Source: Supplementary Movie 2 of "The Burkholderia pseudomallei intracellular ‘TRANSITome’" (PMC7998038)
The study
The authors profile gene expression of single Burkholderia pseudomallei (Bp) bacteria at different stages of host cell infection, then delete genes of unknown function and test the mutants in cell culture and mice.

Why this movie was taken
It compares, over many hours, infection of RAW264.7 mouse macrophage monolayers by two bacterial strains. Left panel: cells infected with wild-type Bp (1026b). Right panel: cells infected with a mutant lacking the hypothetical gene BPSL0636. Live bright-field microscopy; no fluorescent marker, so grey levels report only cell shape, thickness and refraction. Bacteria were added at 10 per host cell; after 1 h the medium was removed, the monolayers were washed, and medium with amikacin and kanamycin was added for the rest of the experiment. Stated timing is one frame every 5 min for 24 h; the file has about 251 distinct frames, so the exact span shown is unsure. No clock or scale bar is known.

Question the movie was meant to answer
How do the infected monolayers change over time in cell shape, arrangement and any cell fusion, and do the two panels differ?

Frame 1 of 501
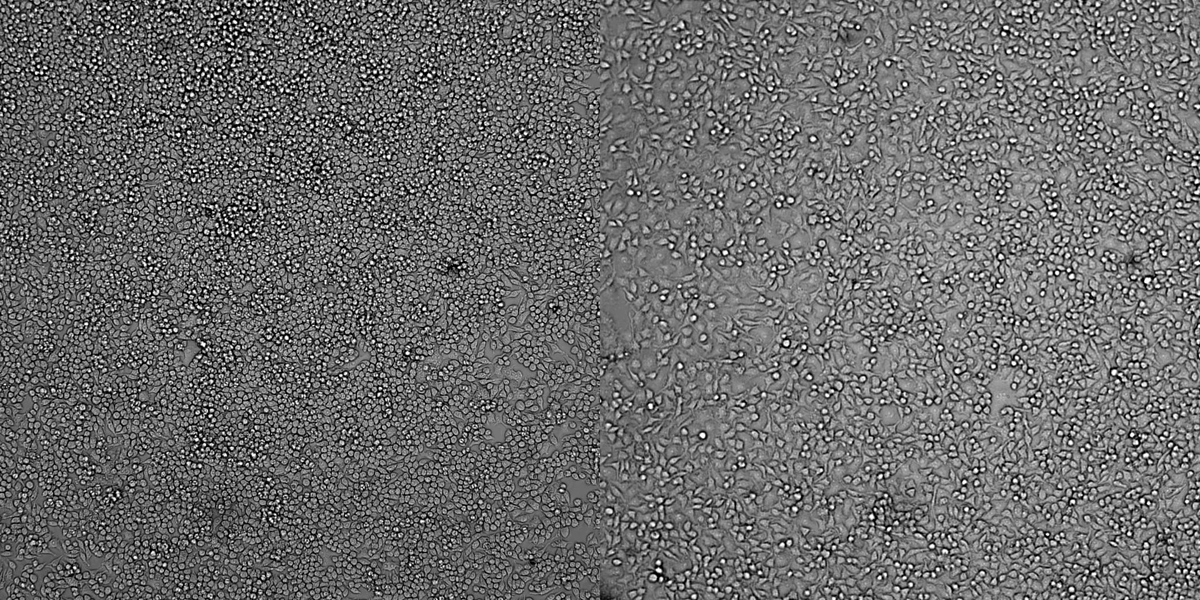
RAW264.7 macrophages adhere, spread and engulf bacteria, normally killing them in phagosomes. B. pseudomallei subverts this: other work shows that it escapes the phagosome using a type III secretion system, multiplies in the cytosol, moves on polymerised host actin, and uses a type VI secretion system (with VgrG5) to fuse neighbouring host membranes. The bacteria thereby spread cell to cell inside multinucleated giant cells, sheltered from amikacin and kanamycin, which mainly kill those outside. The movie asks whether losing BPSL0636, a gene of unknown function, alters this course; bacteria are not resolved here, so the host cells must report it.

At the start, both monolayers consist of separate, small cells with their own outlines, and I see no clear giant cells, as expected if any internalised bacteria have not yet driven detectable fusion. The wild-type-infected macrophages are nearly confluent, packed edge to edge with many rounded, refractile cells and only small gaps. Those given the mutant are sparser, mixing round cells with spread, spindle-shaped ones across open substrate. This difference probably reflects seeding, or possibly magnification, rather than bacterial genotype. It matters because fusion needs membrane contact, so crowding alone could favour it in the wild-type-infected monolayer.

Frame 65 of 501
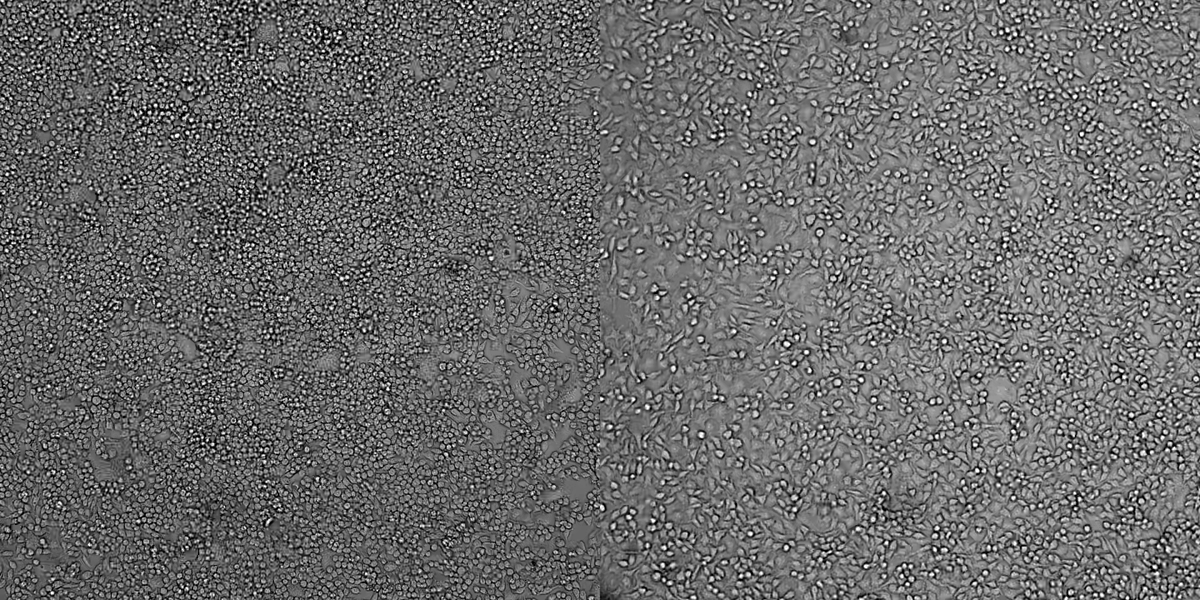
The wild-type-infected macrophages have probably begun to fuse. Scattered through the packed monolayer, small flat patches several cells wide appear where separate cells stood before; a few are discernible about halfway through the interval, and more are present by its end. Several have rounded borders and a finely granular interior, which fits pooled cytoplasm with clustered nuclei better than bare substrate, though nuclei are not resolved and some patches could be spread cells or gaps left by retraction.

The patches arise far apart, as expected if individual infected cells each start their own focus. Bacteria that have reached the cytosol probably drive neighbouring membranes together with the type VI system, and each merger gives the syncytium new neighbours to recruit. Most cells still keep separate outlines.

The mutant-infected macrophages shift and change shape but remain individual round or spindle-shaped cells, without comparable patches. Their sparser contacts could also explain this, so a fusion defect is not yet established.

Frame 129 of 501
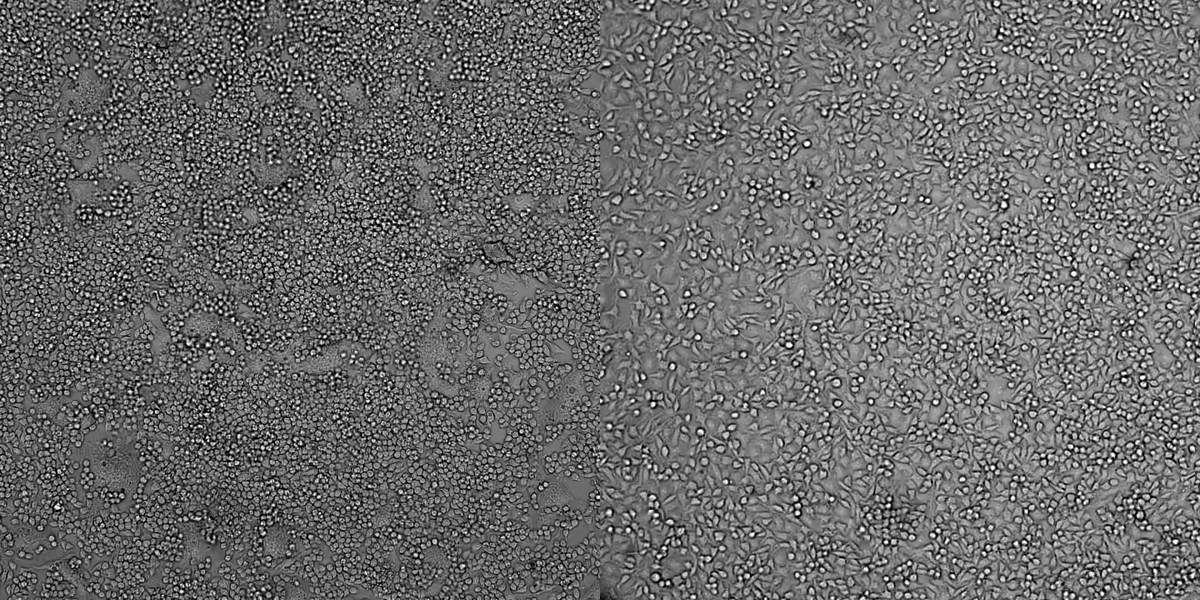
The wild-type-infected macrophages are now building what look like multinucleated giant cells, by enlarging existing foci and starting new ones. Several small patches from before widen steadily rather than in one burst, and new ones appear across the packed monolayer. Their persistence, growth and stippled interiors, which fit many nuclei in shared cytoplasm, strengthen the fusion reading. Smoother areas beside some of them are probably bare substrate, opened as cells are absorbed, retract or detach.

Growth at the edges suggests local spread: bacteria in the shared cytoplasm probably reach the syncytium's border and fuse it to the next cell, and a longer border offers more partners. Some patches become elongated or irregular, perhaps from uneven recruitment or from neighbouring syncytia joining. Bright, rounded cells still border many of them, so fusion is far from complete.

The mutant-infected macrophages remain separate round or spindle-shaped cells. Even where they touch in clusters, no comparable patch expands, which modestly favours a real fusion difference, though density remains a confounder.

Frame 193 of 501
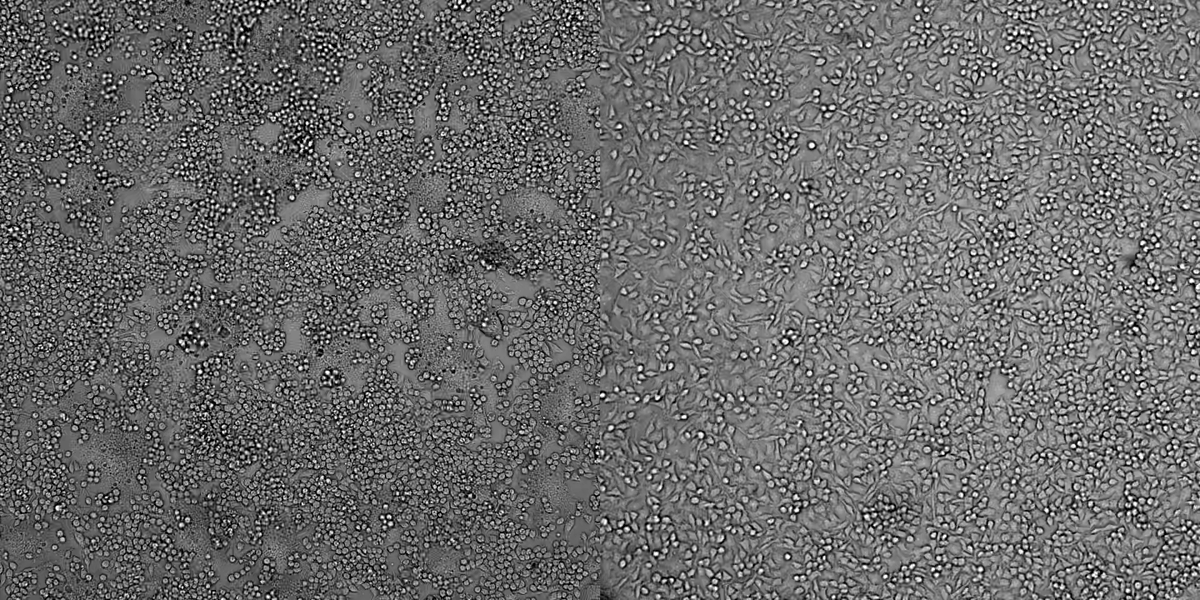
The wild-type-infected monolayer is starting to come apart while fusion continues. Stippled giant cells persist and new ones appear among cells that were still separate. From about mid-interval, smooth, probably bare gaps widen and join between them, leaving unfused macrophages as islands of rounded, refractile cells. Fusion packs many cells into one thin sheet, but the smooth gaps suggest that cells also retract or detach, perhaps as infection disrupts their cytoskeleton and adhesion.

Small dark, round bodies accumulate in and beside several granular patches. They could be vacuoles in failing syncytia or remnants of dying cells. In other work, Bp-infected macrophages can die by pyroptosis and giant cells eventually lyse, but bright-field cannot identify the death pathway here.

The mutant-infected macrophages remain a continuous layer of individual round and spindle-shaped cells, perhaps slightly more crowded. Many now touch without a comparable syncytium forming, so sparse contact alone explains the difference less well, although uptake or intracellular survival could also differ.

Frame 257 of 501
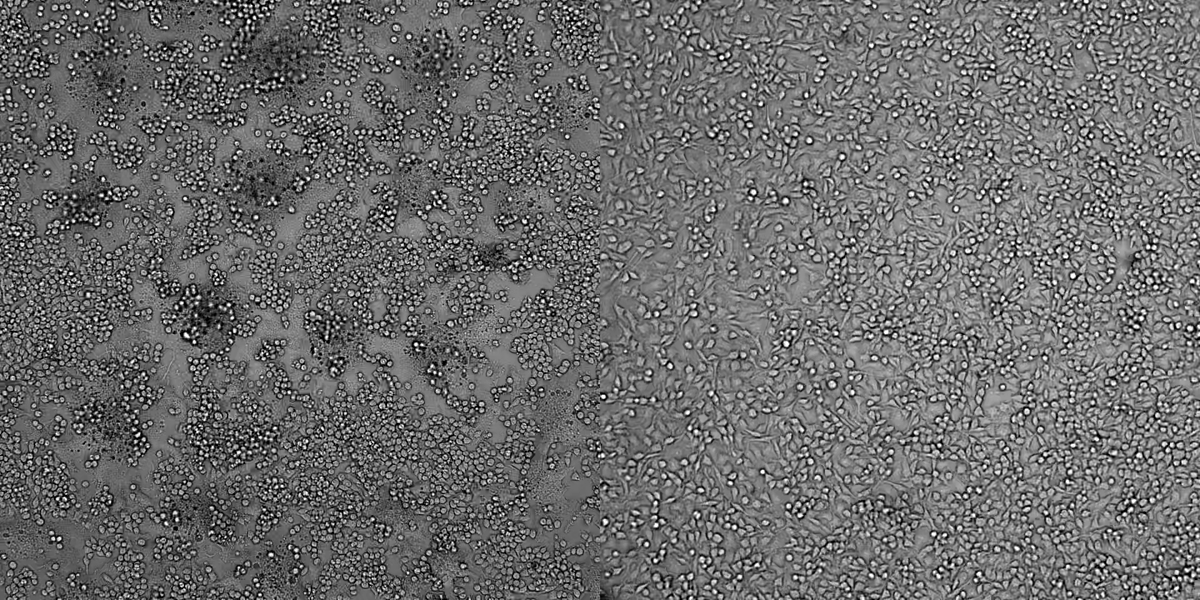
The wild-type-infected monolayer is shifting from spreading fusion towards collapse around its giant cells. Several stippled syncytia become dotted with dark, round bodies while rounded macrophages gather at or over them, gradually forming dense, dark foci. These foci are probably several cell layers high, since thickness and defocus both darken them. Failing syncytia may contract and drag attached neighbours inward, or macrophages may migrate towards dying cells to clear debris; the frames do not separate these. The dark bodies fit vacuoles, condensed nuclei or dead-cell remnants, strengthening the idea that syncytia are degenerating, but lysis is not resolved.

Smooth gaps widen and join between the foci, so the remaining macrophages form rounded islands. Regrouping and loss of adhesion could both contribute, so bare area alone does not measure death.

The mutant-infected macrophages change little: they remain individual round or spindle-shaped cells in a continuous layer. So far they show neither clear fusion nor the loss of monolayer integrity that accompanies it. Whether infection without BPSL0636 is blocked or only slower cannot yet be told.

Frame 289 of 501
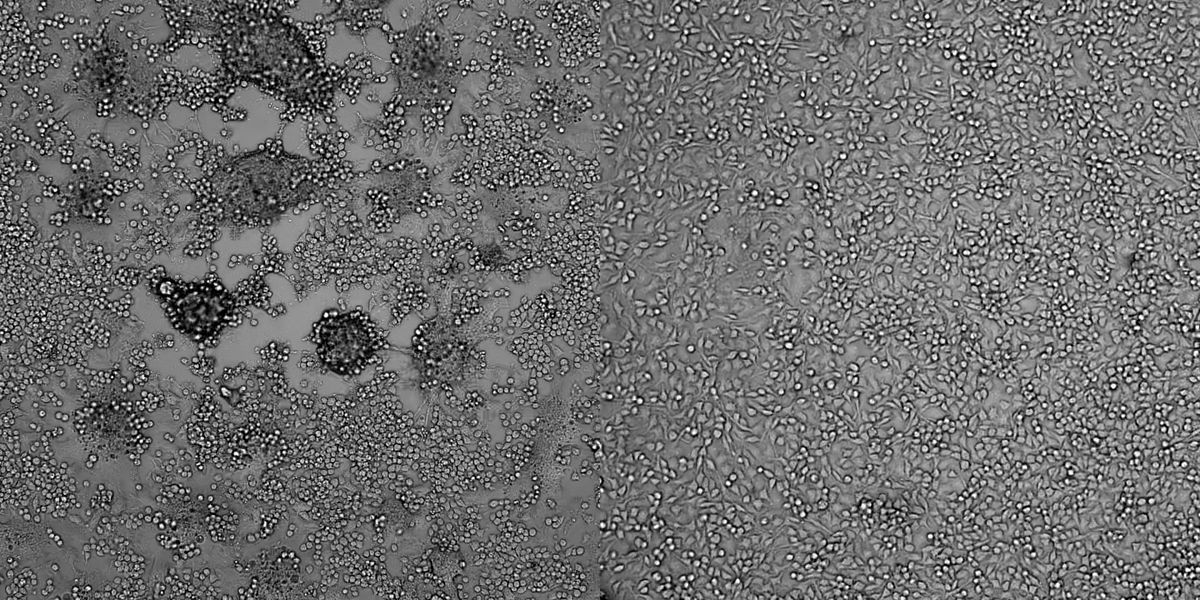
The wild-type giant cells now fail mechanically: syncytial foci tear away from the substrate and pull inward. The first starts early in the interval and is compact about ten frames later. The large focus near the upper edge and the first one's lower neighbour then start almost together, and the broad one between begins last. By the end only the first and its neighbour are thick, compact masses; the other two have drawn in their borders but remain broad sheets. Each detaches fairly abruptly after a long slow build-up. Clean substrate opens around them, while taut strands, probably retraction fibres or stretched cytoplasm, still tether masses to neighbours.

This favours contraction over macrophage migration as the main cause of the dense foci. Actomyosin tension across the shared cytoplasm probably outlasts weakening adhesions, so recoil drags attached rounded cells inward. Releasing one focus may shift load onto its tethered neighbour, though similar infection age could also explain the sequence. Active contraction would imply some remaining energy supply, and lysis is still not evident.

The mutant-infected macrophages remain an adherent layer of individual cells, with no comparable tearing or contraction.

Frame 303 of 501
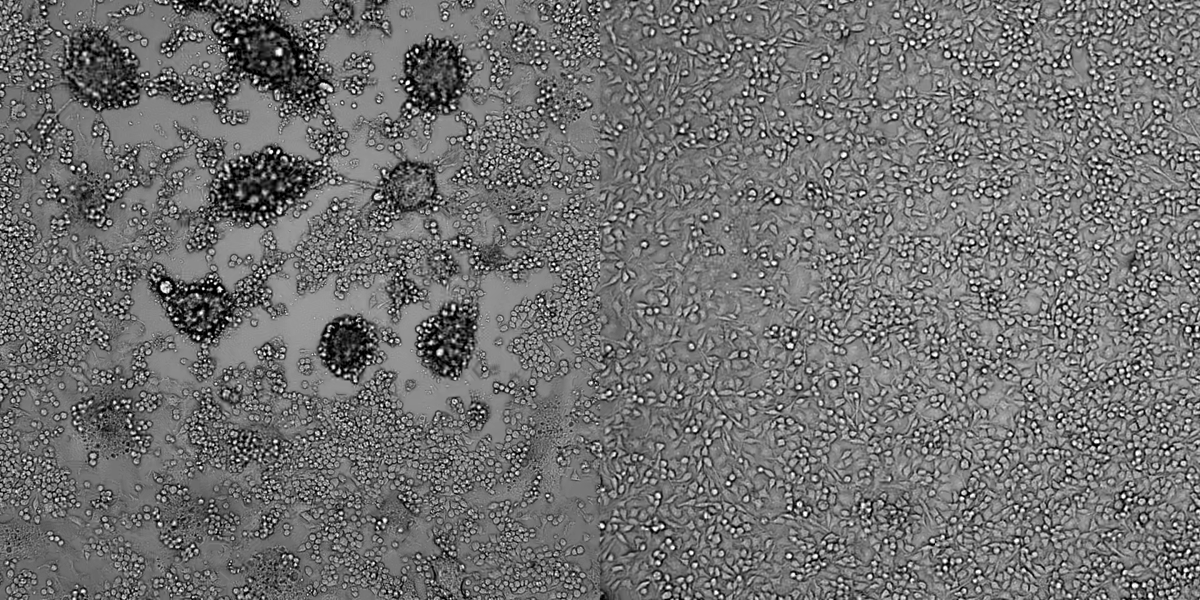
More wild-type giant cells reach the same mechanical failure, several starting within about ten frames of each other. The upper right syncytium retracts first. The upper left one and the small neighbour of the broad middle syncytium follow, while the broad middle one, whose border had already pulled in, thickens from a sheet into a dense mass. Rounded cells are carried at their rims, while flatter foci lower in the monolayer stay spread.

The strand between the two lowest compact masses breaks mid-interval, yet the second keeps contracting. Its shortening is therefore probably driven by its own cortical tension, and load transfer between neighbours is not required. Similar infection age better explains the near-synchrony, although the middle pair's taut strand could still transmit force. An island of unfused macrophages beside that pair barely moves, linking collapse to the fused state.

The mutant-infected layer stays adherent and almost all its cells remain separate. Near its left side, a small stippled area several cells wide emerges by the end of the interval. It may be a first fusion focus, but at this size local thinning looks much the same.

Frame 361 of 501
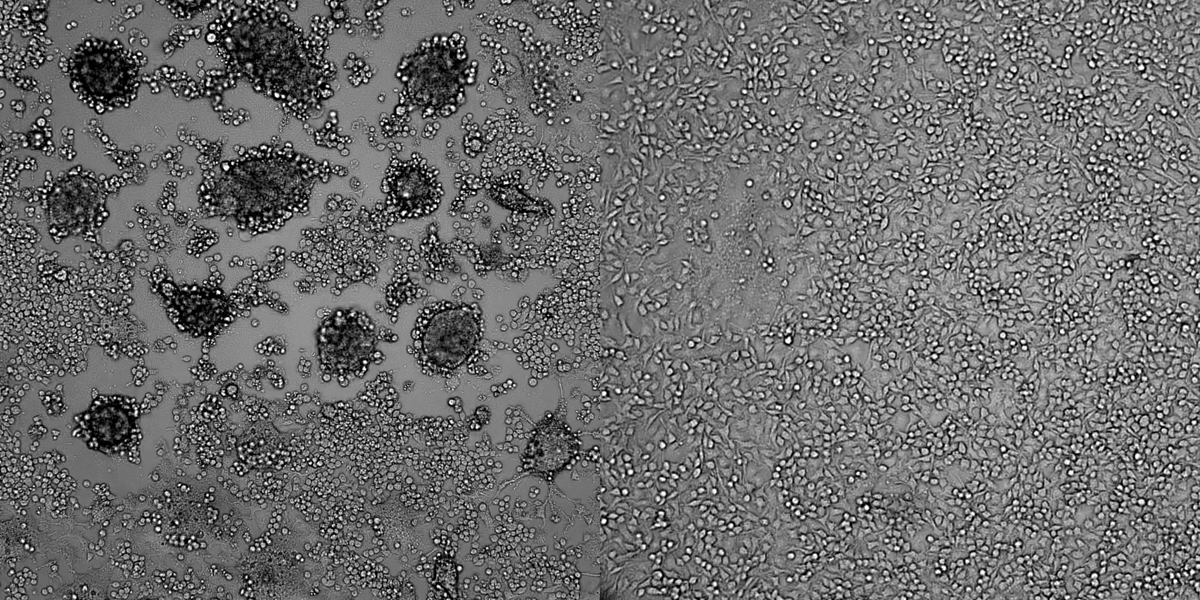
The wild-type giant cells now pass through two stages: collapse, then loosening. Foci that had stayed flat fail in turn, first at the left edge of the monolayer, then the vacuole-dotted one below it, and finally one at the lower right, which ends the interval with retraction fibres still radiating from it. Several earlier masses instead widen and flatten, including the broad middle one and the two lowest of the first group, and their interiors turn finely granular. The left-edge mass contracts and then loosens within this interval. Cortical tension is probably being lost, through energy depletion or swelling as membranes begin to leak. Impending lysis would fit, but re-spreading remains possible. The upper left and triangular masses stay compact.

In the mutant-infected layer, the small stippled area near its left side grows about fivefold as individual cells around it give way. It is now probably a first sizeable syncytium, since bare thinning alone should not keep a stippled interior as it spreads, though local thinning is not excluded. If so, losing BPSL0636 delays or reduces fusion rather than abolishing it.

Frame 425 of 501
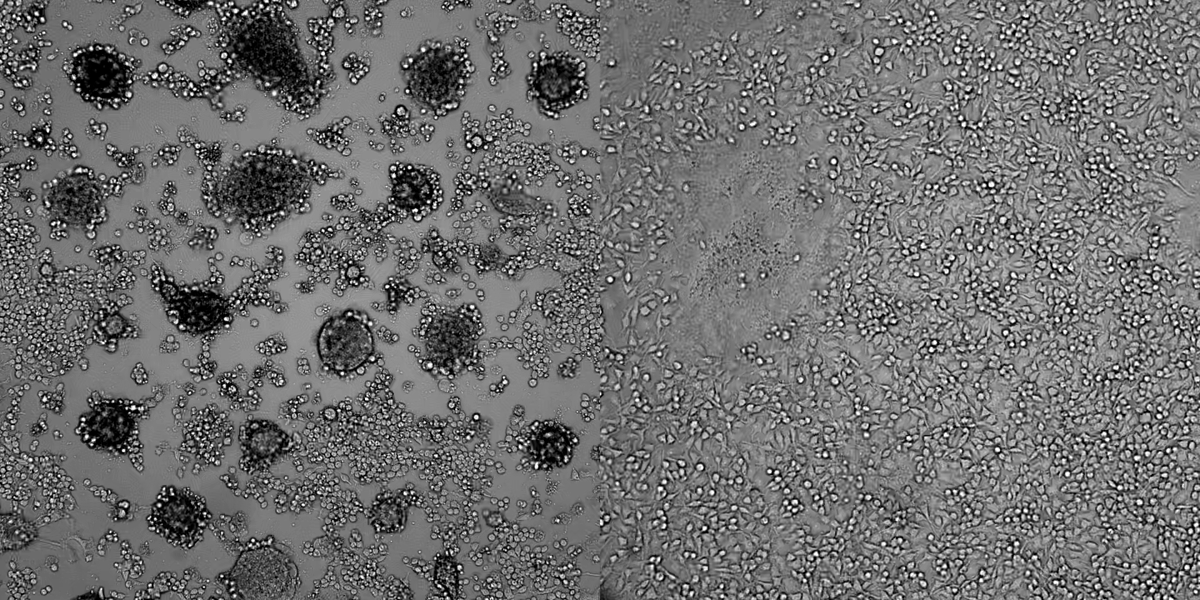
The wild-type giant cells now probably go from contraction to lysis. The last flat foci keep rounding up, first at the lower right and lower left, later at the upper right, so few large spread syncytia remain. Among those that contracted earlier, the right member of the lower central pair holds a smooth, taut border, then loses it within about two frames and turns coarsely granular. The left-edge mass and then the broad middle one change in the same way, each from one frame to the next, while the pair's other member still has a smooth rim. Such sudden, all-at-once loss is what a leaking, swollen cell would show when its membrane bursts, and is much too fast for re-spreading, though without a dye rupture is unproven. An elongated mass nearby also pales and flattens late on.

The mutant-infected patch nearly triples in area, acquires a scalloped border and fills with dark dots, much as wild-type foci did before collapse. A second flat, stippled area appears in the upper left corner, separated from it by a band of unfused cells. This makes local thinning unlikely: the mutant can apparently still drive fusion, but later and at fewer sites. Both syncytia stay spread, and most other macrophages stay separate.

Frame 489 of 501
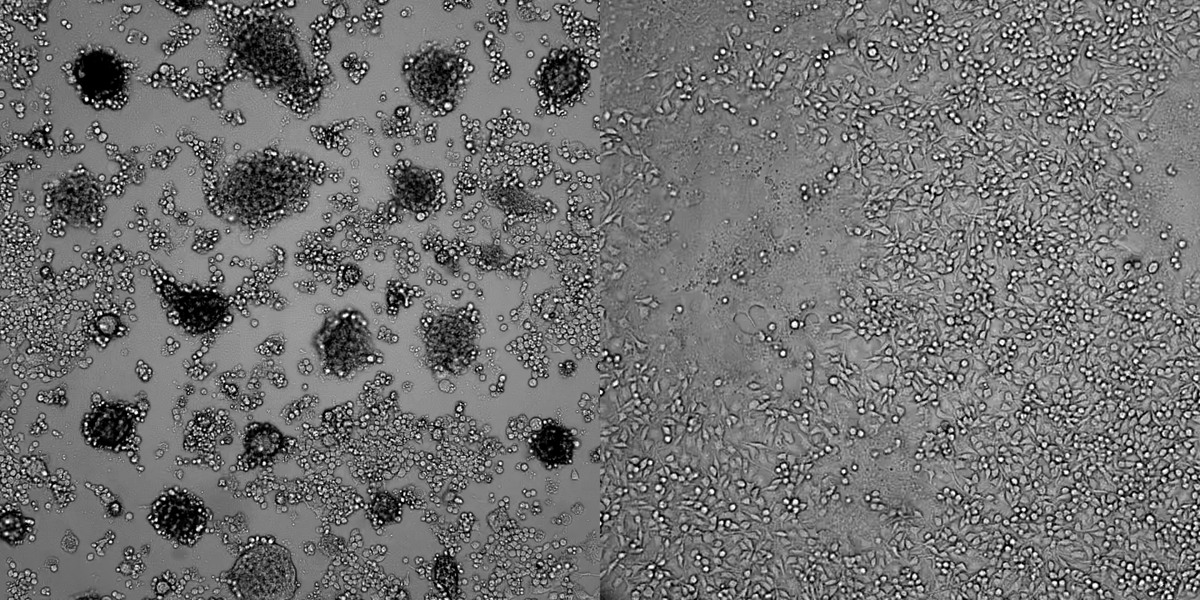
The wild-type giant cells are finishing in probable lysis, and two now repeat the sequence. The left member of the lower central pair keeps its smooth rim, then loses it within about two frames and turns coarsely granular. The compact syncytium above first clears and gains a taut, rounded border, then darkens and coarsens from one frame to the next. Clearing and rounding before sudden loss of the rim fit water entry through a leaking membrane. In single macrophages dying by pyroptosis, leakage and swelling likewise precede lysis (PMC5682879), but the pathway here is unknown. Masses that coarsened earlier barely move or re-spread, as expected of dead remnants. A remaining flat focus at the left edge rounds up, while many unfused macrophages persist as rounded islands.

The mutant-infected syncytium nearly doubles in area while the separate focus in the upper left corner persists, a third at the far right edge grows about fivefold, and another stippled patch emerges among the lower cells. Dark dots remain at the first one's centre. Late on, two adjacent sharp-edged, rounded windows open in its lower part, with a taut strand between them. They are probably holes where the thin sheet is tearing under tension, though large vacuoles could look similar. No mutant focus rounds into a compact mass, so fusion without BPSL0636 seems delayed rather than abolished.

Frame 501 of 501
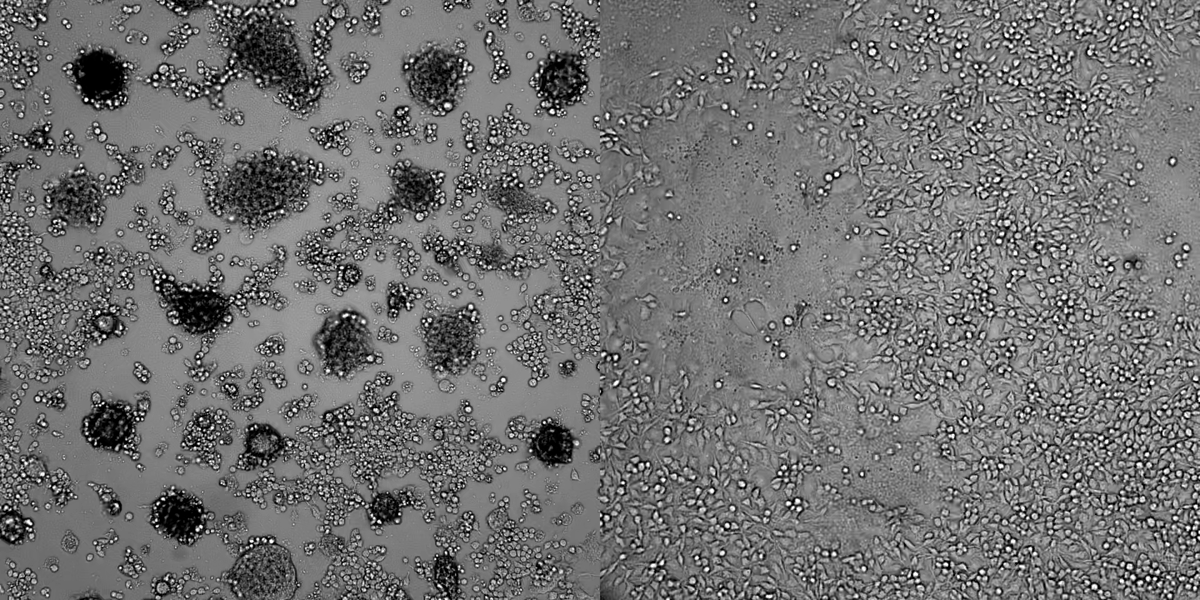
The wild-type-infected monolayer has nearly reached its end state. The collapsed giant cells that lost their rims hold their shape and coarse texture, as expected of dead or inert remnants, while others stay dense and dark. The mass near the upper right corner darkens, and a small one in the lower centre tightens slightly, so a few late syncytia probably still contract. Rounded, unfused macrophages persist as islands, though their viability is unknown.

The main mutant-infected syncytium stays flat and barely advances over these few frames, with dark dots still across its interior. The paired windows in it remain open and sharp-edged, without the whole sheet detaching. The far-right focus and the stippled patch among the lower cells keep widening, so fusion is still spreading at younger sites. Flat regions now make up roughly a quarter of this field, but most macrophages remain individual and adherent.

Overall, bacteria lacking BPSL0636 apparently retain fusion capacity but produce fewer, later syncytia without the collapse seen in the wild type. Slower replication, poorer escape or weaker type VI activity could each explain this; uptake and initial cell density also remain uncontrolled here.

